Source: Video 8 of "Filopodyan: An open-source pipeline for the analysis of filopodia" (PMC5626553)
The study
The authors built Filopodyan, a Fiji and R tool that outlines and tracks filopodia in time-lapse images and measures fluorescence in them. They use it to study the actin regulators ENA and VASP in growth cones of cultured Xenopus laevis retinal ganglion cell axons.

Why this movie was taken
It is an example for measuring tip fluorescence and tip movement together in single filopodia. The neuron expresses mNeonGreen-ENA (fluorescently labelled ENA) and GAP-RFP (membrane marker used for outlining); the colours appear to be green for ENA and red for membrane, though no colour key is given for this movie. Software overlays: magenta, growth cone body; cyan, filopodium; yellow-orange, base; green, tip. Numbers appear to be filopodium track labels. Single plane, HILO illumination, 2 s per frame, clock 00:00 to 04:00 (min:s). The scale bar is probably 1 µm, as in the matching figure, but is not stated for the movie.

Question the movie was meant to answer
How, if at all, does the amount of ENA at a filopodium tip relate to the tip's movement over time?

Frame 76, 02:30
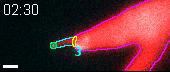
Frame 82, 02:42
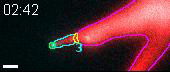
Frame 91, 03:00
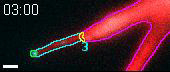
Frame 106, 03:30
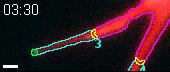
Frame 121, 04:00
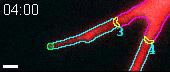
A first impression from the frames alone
One substrate-fixed site appears three times: as an ENA-bright patch, as the parked filopodium base, then as a bead where the process bends. Seen: the pale patch that stays put at 02:36-02:44 while the front passes and returns lies at nearly the same place in the field as the bead on the thinned shaft at 03:32-04:00. The filopodium base parks within roughly half a scale bar of this place from about 03:00 to 03:24. From 03:32 the process is kinked at the bead: the distal segment is shallower than the segment running back to the growth cone, as if two straight spans met at a pin. The bead looks pale again at 03:52. Established: ENA/VASP proteins also localise to cell-substrate adhesions. Inference: ENA carried by the advancing front may have marked or joined an adhesion that later resisted retraction and shaped the thinned process. The notes treat the patch, base hold and bead separately. Positions are judged by eye, and the patch is not visible continuously between about 02:52 and 03:30.

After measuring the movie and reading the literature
ENA spot marks where a collapsing arm stops
In one growth cone a spot of the actin regulator ENA stays at one place on the dish while the arm around it collapses, and the filopodium base, a swelling and a bend then sit at that place; a second growth cone, labelled for the related protein VASP, shows the same without the bend.

The cause is untested: no adhesion marker, interference image or cut was available, so adhesion and anchoring below are inference. 

In Video 8 a growth cone arm runs forward over filopodium 3, then collapses to a thin process. The first reader proposed that one place shows up three times: as an ENA patch, as the parked base, and as a bead at a bend.

The pixels support this for the one arm followed. The patch holds at x 87-88.4 in frames 77-85 while the front withdraws. The base then parks at x 79-86.5, just distal to the patch rather than on it. A search of the whole process finds a local swelling at x 85-91 in 17 of 18 frames, and in frames 117-121 the swelling and bend both lie at x 87-92. One pixel is about 0.07 µm, and the tip meanwhile retracts about 1.9 µm.

Several measurements go the other way. The swelling is the largest one in only 9 of 18 frames. The bend before frame 116 depends on the fit range, and earlier shafts also give bends at scattered places. Late ENA excess is small, and overlays hide the site in frames 88-105. The overlay-free Fig 5C fills that gap: a pale spot at constant height through 232 s, unclear at 224 s, shifted at 240 s. Its legend does not mention it.

Of four other movies opened, three show a fixed patch that the edge passes and leaves: ENA in Video 5, VASP in Videos 6 and 10. Video 9 could not be tested. Video 6 also repeats the sequence: a VASP patch already on the shaft is covered by the arm, and after retraction the edge parks just beyond it, leaving a swelling. So patch, parked edge and swelling occur in 2 of 5 movies, and the bend in 1 of 5. The Video 6 sites were picked after viewing.

The best explanation is an ENA/VASP-containing shaft adhesion that was overrun and outlasted the arm. The main rival is a passive leftover at the shaft-arm junction with ENA a bystander. Base, swelling and bend all follow once shrinkage stops at a point, so they are not independent proofs of anchoring.

The nearest paper opened describes fibroblast shaft adhesions overrun by a lamellipodium that pauses at their distal end. A 2002 paper whose title names filopodial shaft adhesions could not be opened. What is left as new is ENA and VASP marking such sites live in retinal growth cones, and the site outlasting retraction as base and swelling.

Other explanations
(a) Passive leftover: membrane and cytoplasm held at the shaft-arm junction, ENA/VASP a bystander. For: the bead is mainly membrane; swellings elsewhere in Video 8 are as large in 9 of 18 frames. Against: the ENA spot precedes the bead and lies to one side of the shaft; in Video 6 the VASP patch precedes the arm. About 18% as the whole story.

(b) Non-adhesive actin or membrane structure at the filopodium root. For: ENA/VASP bind growing filament ends (established). Against: fixed while the arm and tip move in opposite directions. About 10%.

(c) Chance overlap: naive chance near 5% for one site within 2 px on a 90 px process; unlikely given Fig 5C continuity and Video 6. About 1%.

(d) Overlay or display artefact: label '3' contaminates green near (85-90, 43-49) in frames 90-105, so that stretch was not used; Fig 5C has no overlay. About 1%.

(e) Drift: no fixed landmark in Video 8, so not excluded there by measurement; tips, edges and patch move differently, which drift cannot give.

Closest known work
PMC4167701 (Hu 2014; opened, passages read) is nearest: integrin beta3 filopodium-shaft adhesions in fibroblasts are overrun by the advancing lamellipodium, which pauses at their distal end; its introduction says shaft adhesions recruit VASP. Same: shaft patch present before the edge, overrun, edge pausing just distal. Left as new: live ENA/VASP in growth cones, and the site persisting after the arm retracts, with base and swelling left there.

PMC6345628 (opened, passages): paxillin clusters in shafts give rise to focal adhesions when the lamellipodium advances. Other cells and marker.

PMC11006392 (opened, passages): same kind of neuron; Ena puncta at bases, shafts and tips; advancing lamellipodium restarts static filopodia. No fixed anchor in the passages read.

PMC5651867 (opened, passages): vinculin stays at the base while myosin X leaves.

PMC7239657 (abstract only): Ena/VASP loss impairs integrin-dependent adhesion.

Steketee and Tosney 2002 (PMC6758076; could not be opened), on filopodial shaft adhesions controlling lamellar extension; title only, may be a closer precedent.

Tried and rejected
First bead search used a window centred near the site (x 74-106) and was biased; replaced by a search of the whole process, which kept the site but showed larger swellings elsewhere in half the frames. Bend positions before f116: rejected, dependent on fit range. Early-shaft control: scattered vertices, so bends alone are not used. ENA tracking through frames 88-105: rejected, overlays on the site. Late G/R maps: dominated by outlines. Pivot over frames 94-121: SD at x 88-92 is 0.9-1.0, not clearly below 0.8-1.5 elsewhere; only frames 107-121 support it. Edge-patch control: noisy from outlines. Video 6 site at y 434: not overrun to any extent measured, no clear swelling, moves to about 444, so not counted. Video 9: saturated.

